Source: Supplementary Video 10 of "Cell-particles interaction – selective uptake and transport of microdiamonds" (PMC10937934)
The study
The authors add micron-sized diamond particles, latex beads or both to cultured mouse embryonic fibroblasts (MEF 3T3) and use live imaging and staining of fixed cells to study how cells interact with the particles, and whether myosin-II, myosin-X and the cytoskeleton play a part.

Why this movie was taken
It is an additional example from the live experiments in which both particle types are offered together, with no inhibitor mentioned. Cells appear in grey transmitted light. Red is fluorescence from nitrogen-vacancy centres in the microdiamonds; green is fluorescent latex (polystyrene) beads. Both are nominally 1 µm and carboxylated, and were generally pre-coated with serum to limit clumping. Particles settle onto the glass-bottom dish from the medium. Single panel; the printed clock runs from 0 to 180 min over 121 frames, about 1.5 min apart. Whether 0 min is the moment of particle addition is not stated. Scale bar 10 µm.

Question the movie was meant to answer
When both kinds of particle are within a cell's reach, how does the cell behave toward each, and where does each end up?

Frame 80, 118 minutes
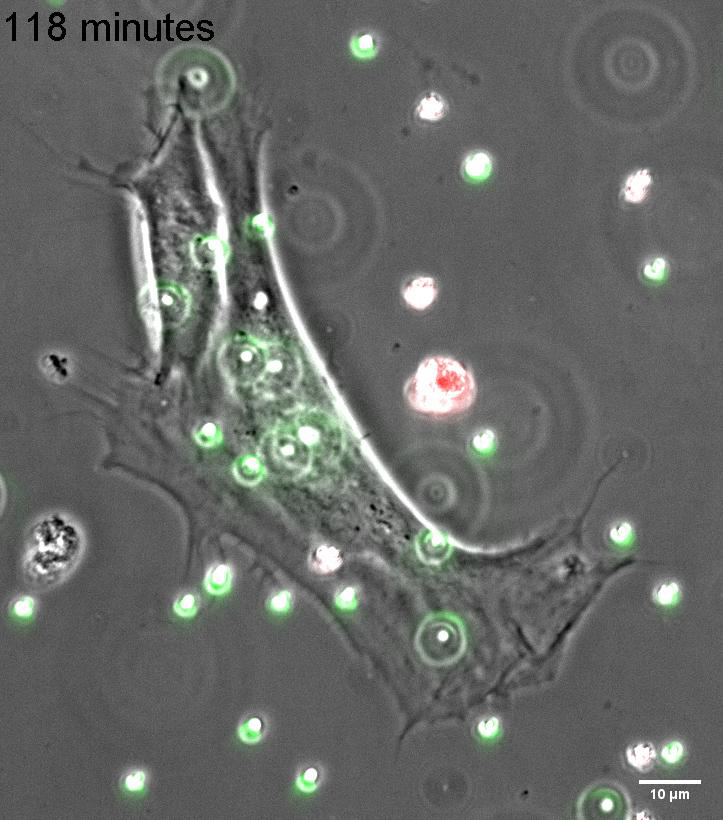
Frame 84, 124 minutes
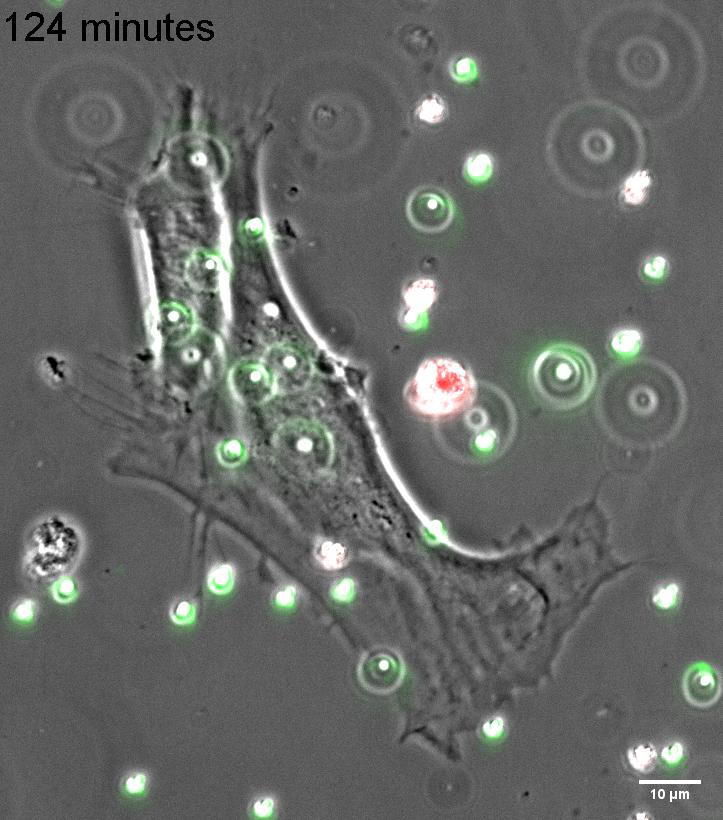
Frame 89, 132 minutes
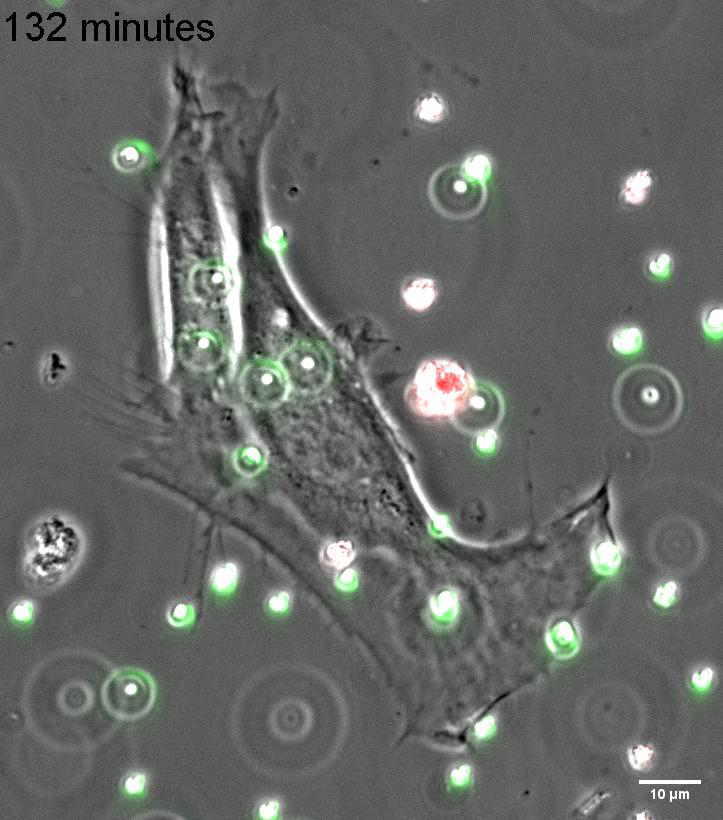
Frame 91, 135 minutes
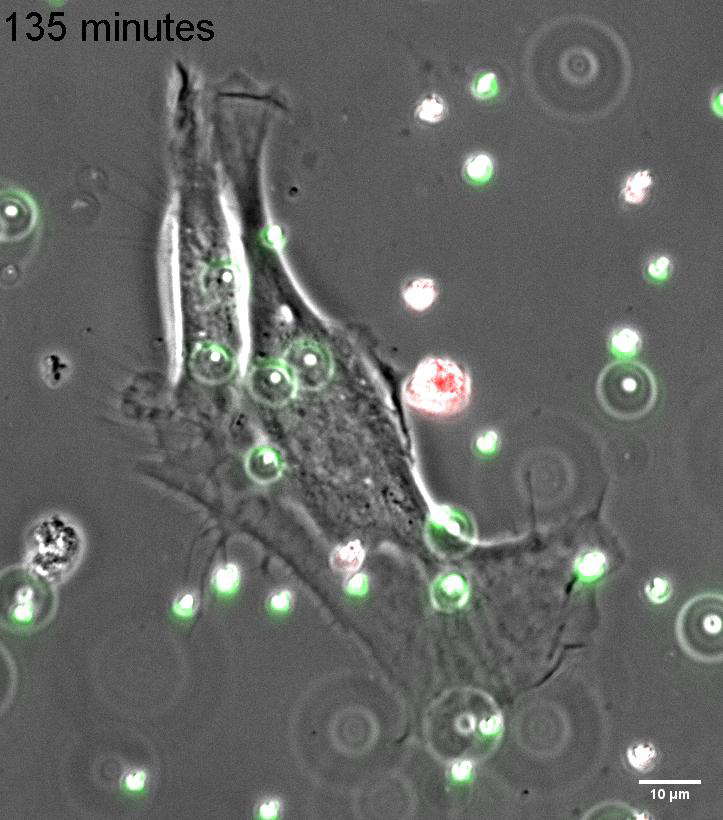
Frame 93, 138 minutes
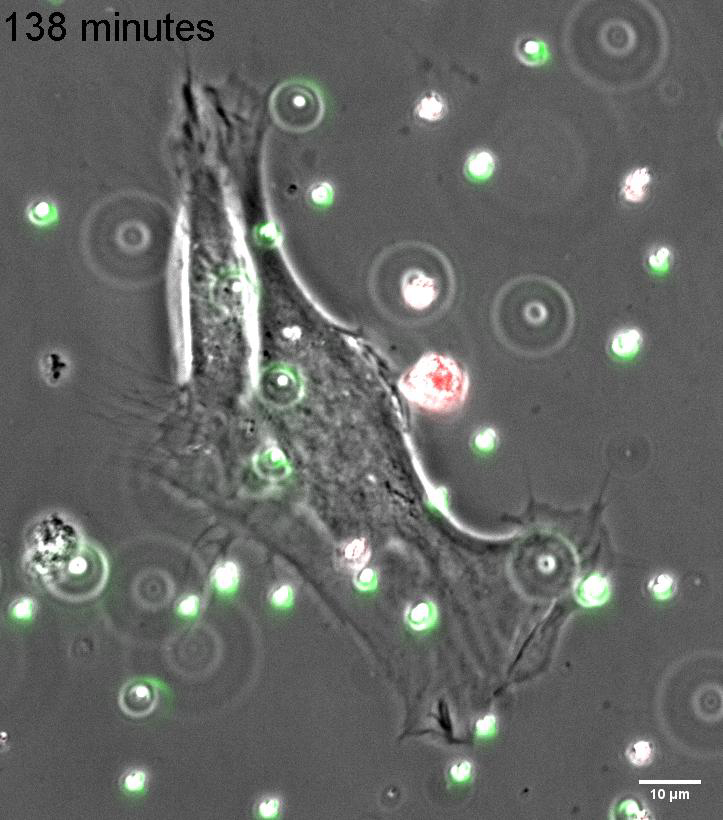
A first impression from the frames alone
The cell comes to the diamond more than the diamond comes to the cell. The notes describe the clump being drawn in. Comparing its place at about 112 min with 180 min, its net shift over the glass is only about 5-6 µm (my contact-sheet estimate). It moves inward at 141-144 min, then up along the edge and back outward with the cell. Over the same period the cell edge at that level advances from well short of the clump to its far side, roughly 15-20 µm. Beads and cell-cell borders over the body also shift toward the clump between about 135 and 150 min. A short reel-in plus a large advance of the cell over the cargo is a different picture from pure retrieval. It could mean that the bound diamond acts as an anchor on which the cell pulls itself forward (inference).

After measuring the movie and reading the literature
Migrating fibroblast mostly travels to the diamond clump
In one filmed event, a fibroblast closed most of the distance to a diamond clump by moving its own edge and body, but it began about 20 minutes before the clump moved and along diamond-free edge too, so the movie does not show it using the diamond as an anchor.

The anchor reading was not tested by force, and this is 1 cell and 1 clump. What can be tested here is timing and geometry.

The first reader's measurement holds. The clump lay still until about 141 min, jumped 5 µm toward the cell in 3 min, then rode up along the edge and slowly outward, a net shift of about 6.4 µm. The edge at that level advanced about 20 µm. It started about 12 µm from the clump, and roughly three quarters of that gap was closed before the clump moved. Against granules beside the nucleus, about 77% of the relative x motion was the cell's and 23% the clump's. Stable settled diamonds held to about half a micrometre in x.

The suggested meaning, a diamond anchor on which the cell pulls itself, is not supported. Edge and interior turn right at 118-120 min, some 20 min before the clump moved, with no visible contact at the start. Diamond-free edge 8-16 µm below the clump advanced 74-92% as far before the jump. The opposite lamella withdrew over the same period. The clump gave way quickly, and the paper calls particles weakly attached, so it would be a poor foothold (inference).

Several measurements go the other way. Edge above the clump advanced only 20-40% as far, so the bulge is largest facing the clump, though the nucleus lies near that level too. Ruffles formed on that side and neared the clump by about frames 88-90. Interior speed rose from about 0.27 to 0.56 µm/min at the jump, with just-overlapping spreads, and returned to 0.28 by frames 105-110. The upper edge also sped up after capture. Steering by an early unseen filopodium therefore stays possible (about 20%), and a brief mutual pull is not excluded.

Other movies split. In Video 2 the diamond itself travels about 21 µm to an edge that moves little, so the method can detect retrieval and "cell goes to particle" is not general. In Video 1 the cell body travels to settled diamonds (by eye): 1 of 2 that could be judged.

The paper already says this cell "moves closer to area 4 (MD) and extends protrusions", and Supplementary Fig. 3 shows it. Pick-up by migrating cells is known, and macrophages move toward held bacteria. New here are only the numbers. Best reading (about 70%): ordinary fibroblast migration with pick-up on the way.

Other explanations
1. Diamond as anchor on which the cell pulls itself: about 6%. For: doubling of interior speed at f95-97, faster upper edge after capture. Against: onset about 20 min before the clump moved; advance below the clump at the same time; clump yields; speed back to baseline by f105-110 while the clump is still held. No force was measured.
2. Cell steered to the clump by early unseen filopodial contact or sensing at a distance (the paper's "approach"): about 20%. For: the bulge is largest facing the clump and ruffles form there. Against: no visible bridge at f80; advance extends 16 µm below it; the nucleus lies near that level, so a bulge there is expected anyway. One cell cannot separate this from coincidence.
3. Pure retrieval of the clump: about 1%; clump motion is about a quarter of the closing distance.
4. Stage drift or display artefact: about 1%; stable settled diamonds hold to about 0.5 µm in x.
5. Pushing by the neighbour: about 2%, not tested directly; the edge moves from f80-82 while the neighbour's outer border at y=280 is still in place at f84.

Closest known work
Nearest: PMC10937934 (source, opened), which reports that this cell approaches the clump. Left as new: only the numbers (about 77/23 split, earlier onset, broad advance).
PMC3791455 (opened): macrophage filopodia hold surface-bound E. coli, the bacterium does not move in, and a lamellipodium "ultimately steered the macrophage to move towards the bacterium". Same: cell goes to a held particle and engulfs it. Differs: macrophage, fast, specific bond; here no early bridge seen. It also cites filopodia as tentacles pulling targets in for fibroblasts and macrophages.
PMC5691206 (opened, passages): cites single cells migrating over gold nanoparticles that "vacuum-clean" them with the leading edge; reports spreading aggregates clearing microparticles. Differs: no cell/particle motion split.
PMC2195451 (abstract only): phagokinetic track assay.
PMC5299216 (abstract only): retrograde movement of beads on Swiss 3T3 lamellipodia, like the brief reel-in.

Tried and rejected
Reference particles first tracked at wrong coordinates, discarded and repeated. Bottom-right diamond and some latex beads wander, so drift was judged from the stable diamonds. Nucleus template unreliable before about f88; replaced by granules and a 46-point grid. Edge tracks at y=330-390 after f94 can lock on to diamonds, and y=440-490 in the last frames on to beads, so the comparison along the edge uses f80-94. Video 2 served as a positive control for retrieval: about 21 µm of particle travel found. My first draft said the diamond-free edge advanced equally; that holds approximately below the clump but not above it, and is corrected here. Six literature searches (titles and abstracts, open papers) found no anchor-type report.

